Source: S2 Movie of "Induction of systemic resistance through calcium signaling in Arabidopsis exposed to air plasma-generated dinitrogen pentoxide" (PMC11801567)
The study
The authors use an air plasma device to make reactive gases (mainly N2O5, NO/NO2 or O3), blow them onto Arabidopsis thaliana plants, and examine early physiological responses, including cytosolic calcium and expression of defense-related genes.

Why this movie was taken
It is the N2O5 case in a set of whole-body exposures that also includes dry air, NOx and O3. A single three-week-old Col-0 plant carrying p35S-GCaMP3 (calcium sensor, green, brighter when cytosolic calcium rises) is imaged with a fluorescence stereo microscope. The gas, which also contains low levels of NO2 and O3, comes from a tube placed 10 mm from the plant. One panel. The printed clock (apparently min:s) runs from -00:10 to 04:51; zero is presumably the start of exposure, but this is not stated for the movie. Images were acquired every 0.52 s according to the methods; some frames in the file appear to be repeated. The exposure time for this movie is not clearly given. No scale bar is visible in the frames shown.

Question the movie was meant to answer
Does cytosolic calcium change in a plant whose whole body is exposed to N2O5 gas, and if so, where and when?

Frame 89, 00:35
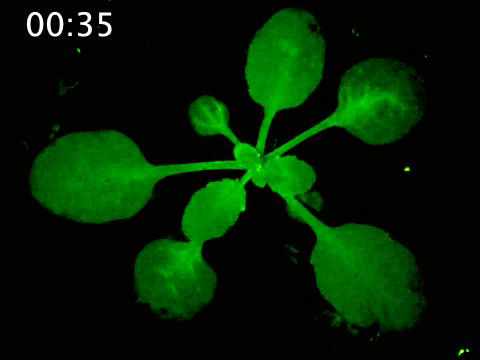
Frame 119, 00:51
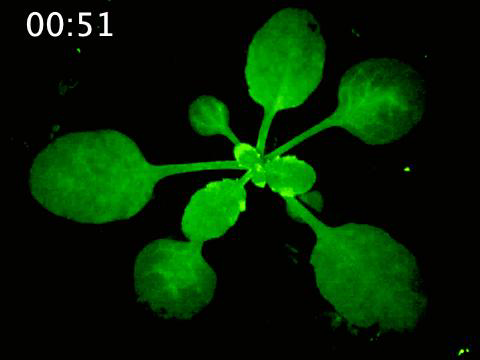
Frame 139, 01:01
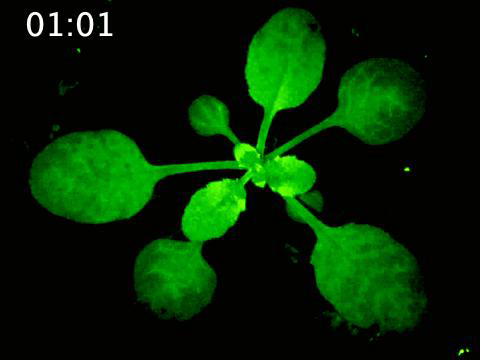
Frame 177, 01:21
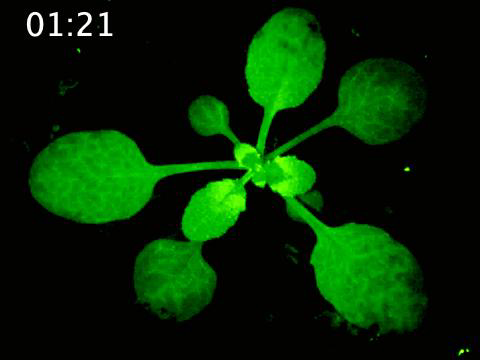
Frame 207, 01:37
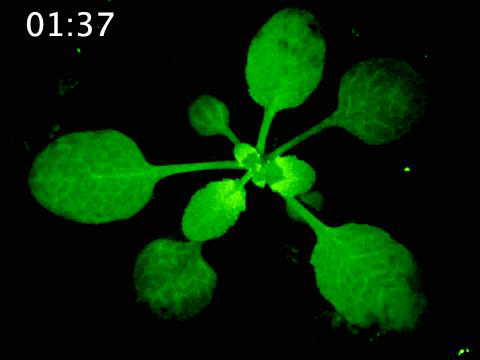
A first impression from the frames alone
Young leaves launch the second calcium rise at margins and a tooth, and it converges inward. Seen: a tooth near the base of the expanding leaf and the outer edge of the smallest leaf brighten by about 00:41. Both margins of the leaf across the centre follow, and their bright zones extend inward until they meet mid-blade by about 01:21. The tissue beside the petiole and basal midline lags. Established: leaf teeth carry hydathodes, which are open pores, and edges have thinner air boundary layers. Inference: gas products may enter or concentrate at hydathodes or margins, then seep or relay inward over tens of seconds. Tooth cells may instead be intrinsically more excitable. The first rise in the same leaves was nearly even, so a simple edge-entry model must explain why it shows only in the second phase.

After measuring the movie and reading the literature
Young-leaf calcium waves run from edge to middle
After N2O5 gas, the youngest leaves of one plant show a second calcium rise that starts at a tooth and the edges and moves inward, and a similar edge-first rise appears in young leaves of a second plant that a film kept out of the gas, so gas entering at those edges is probably not needed.

First, what is missing: each condition is one plant, nobody measured gas leakage under the film, and no movie resolves pores or veins at about 75 um per pixel. Cause and route are therefore inferred.

What is seen is firm. In the whole-plant N2O5 movie the youngest leaves rise twice. The first rise is nearly even across each blade. The second begins at the outer edge of the smallest leaf and at one tooth of the expanding leaf at about 34-35 s, then at the margins of the cross-centre leaf at 37-39 s. Interior sites follow at 49-54 s, and the basal midline makes its main rise last. Edges lead cores in 3 of 3 young leaves, by 7-15 s. Leaves do not shift, and dry air shows no such rise. The first reader was right, though the onset is some 6 s earlier than stated and the fronts leave a dark basal wedge.

Does gas enter at those edges? In the local-exposure movie a film shields all but one older leaf. The shielded young leaves still rise evenly, pause, and rise again from their edges, in 2 of 3 leaves; the third could not be scored. The lead is small, about 4 s, and the edge-distance correlation weak. If leaked gas were responsible, edges nearest the hole should go first. In the expanding leaf near and far edges start 2 s apart and onset does not track distance (rho 0.05); in the other leaf two far edges precede the nearest ones. An old leaf stays flat. So entry at these edges is probably not needed, but a leak is not excluded.

I favour a plant-borne cue that shows first at the edges, with more excitable edge cells as the chief alternative or partner. No signal is seen coming through the young petiole, which speaks against simple visible arrival from the base. Nor is the pattern general: NOx shows it in 2 of 5 young leaves and O3 in 0 of 1. Spread law is undecided.

The paper notes early young leaves and a slow wave avoiding the midrib, but plots only older leaves. Elsewhere, glutathione evokes margin-to-midvein calcium in systemic leaves, and wounding both directions. The direction is known; the delayed edge-first phase in young leaves after a gas is what is left as new. Next: measure leakage with a gas-sensitive strip under the film, block the exposed petiole, and image teeth closely in several plants.

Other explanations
1. Edge or hydathode tissue more excitable or faster, so a plant-wide cue is read out edge-first with no carried wave: about 20% as the sole account; untested and compatible with a plant-borne cue.
2. Gas or its products entering at hydathodes or edges (first reader's lead), about 15%, including leakage under the S5 film. For: a tooth is an early site; some NOx tooth tips brighten; S5 film leak unmeasured; hole-facing edge leads by 2 s in one leaf. Against: pattern in shielded leaves; onset not ordered by distance from the hole; first rise under direct gas nearly even; the paper's close-up shows scattered blade spots first.
3. Glare as the source of S5's first phase, under 5%: a glare at 21 s adds ~6 units to background and is gone by 25 s, whereas the leaf stays ~40 units up. This corrects my earlier reading of the background patch as a leak hint; its relative rise was 6 display units.
4. Diffusion v relay: undecided. Linear fits better at the S2 tooth (rms 1.3 v 3.7 s), S2 upper margin, cross-centre top and S5 upper margin; square-root at the cross-centre bottom (1.9 v 4.3 s) and two S5 sites.
5. Movement, focus or display artefact, under 2%.

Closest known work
Nearest: PMC11850895 (opened, passages): glutathione-triggered systemic calcium is 'preferentially initiated from marginal veins and rapidly transmitted to the mid veins'; glutamate runs mid-to-margin; wounding shows both. Same: GCaMP3, systemic leaves, margin-to-middle. Differs: chemical or wound at a cut leaf, vein-based, rapid. Left as new: a separate, delayed edge-first second phase in young leaves after a gas, with one tooth start.
PMC11801567 (source): slow wave avoiding midrib, older leaves.
PMC12411437 (opened, passages): wound calcium spreads out from veins, opposite direction.
PMC3927637 (opened, passages): root salt gives two phases in mature leaves, one in young; opposite age pattern.
PMC9586480 (opened, passages): local waves by amino-acid diffusion and GLR3.3; possible mechanism.
PMC10582025 (opened, passages): volatile-evoked calcium; no young-leaf margin start in those passages.

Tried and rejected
Gas entry at hydathodes as a needed cause: weakened by S5, not excluded. Diffusion v relay: sites disagree. NOx as a replicate: 2 of 5 leaves only. O3 as a replicate: tie. S5 pooled edge-distance score: weak (0.15-0.28), so the S5 claim rests on regional traces and sectors. Claim that teeth in general start the rise: dropped, one tooth resolved. My earlier claim that old-leaf flatness proves vascular routing: softened to 'fits'.

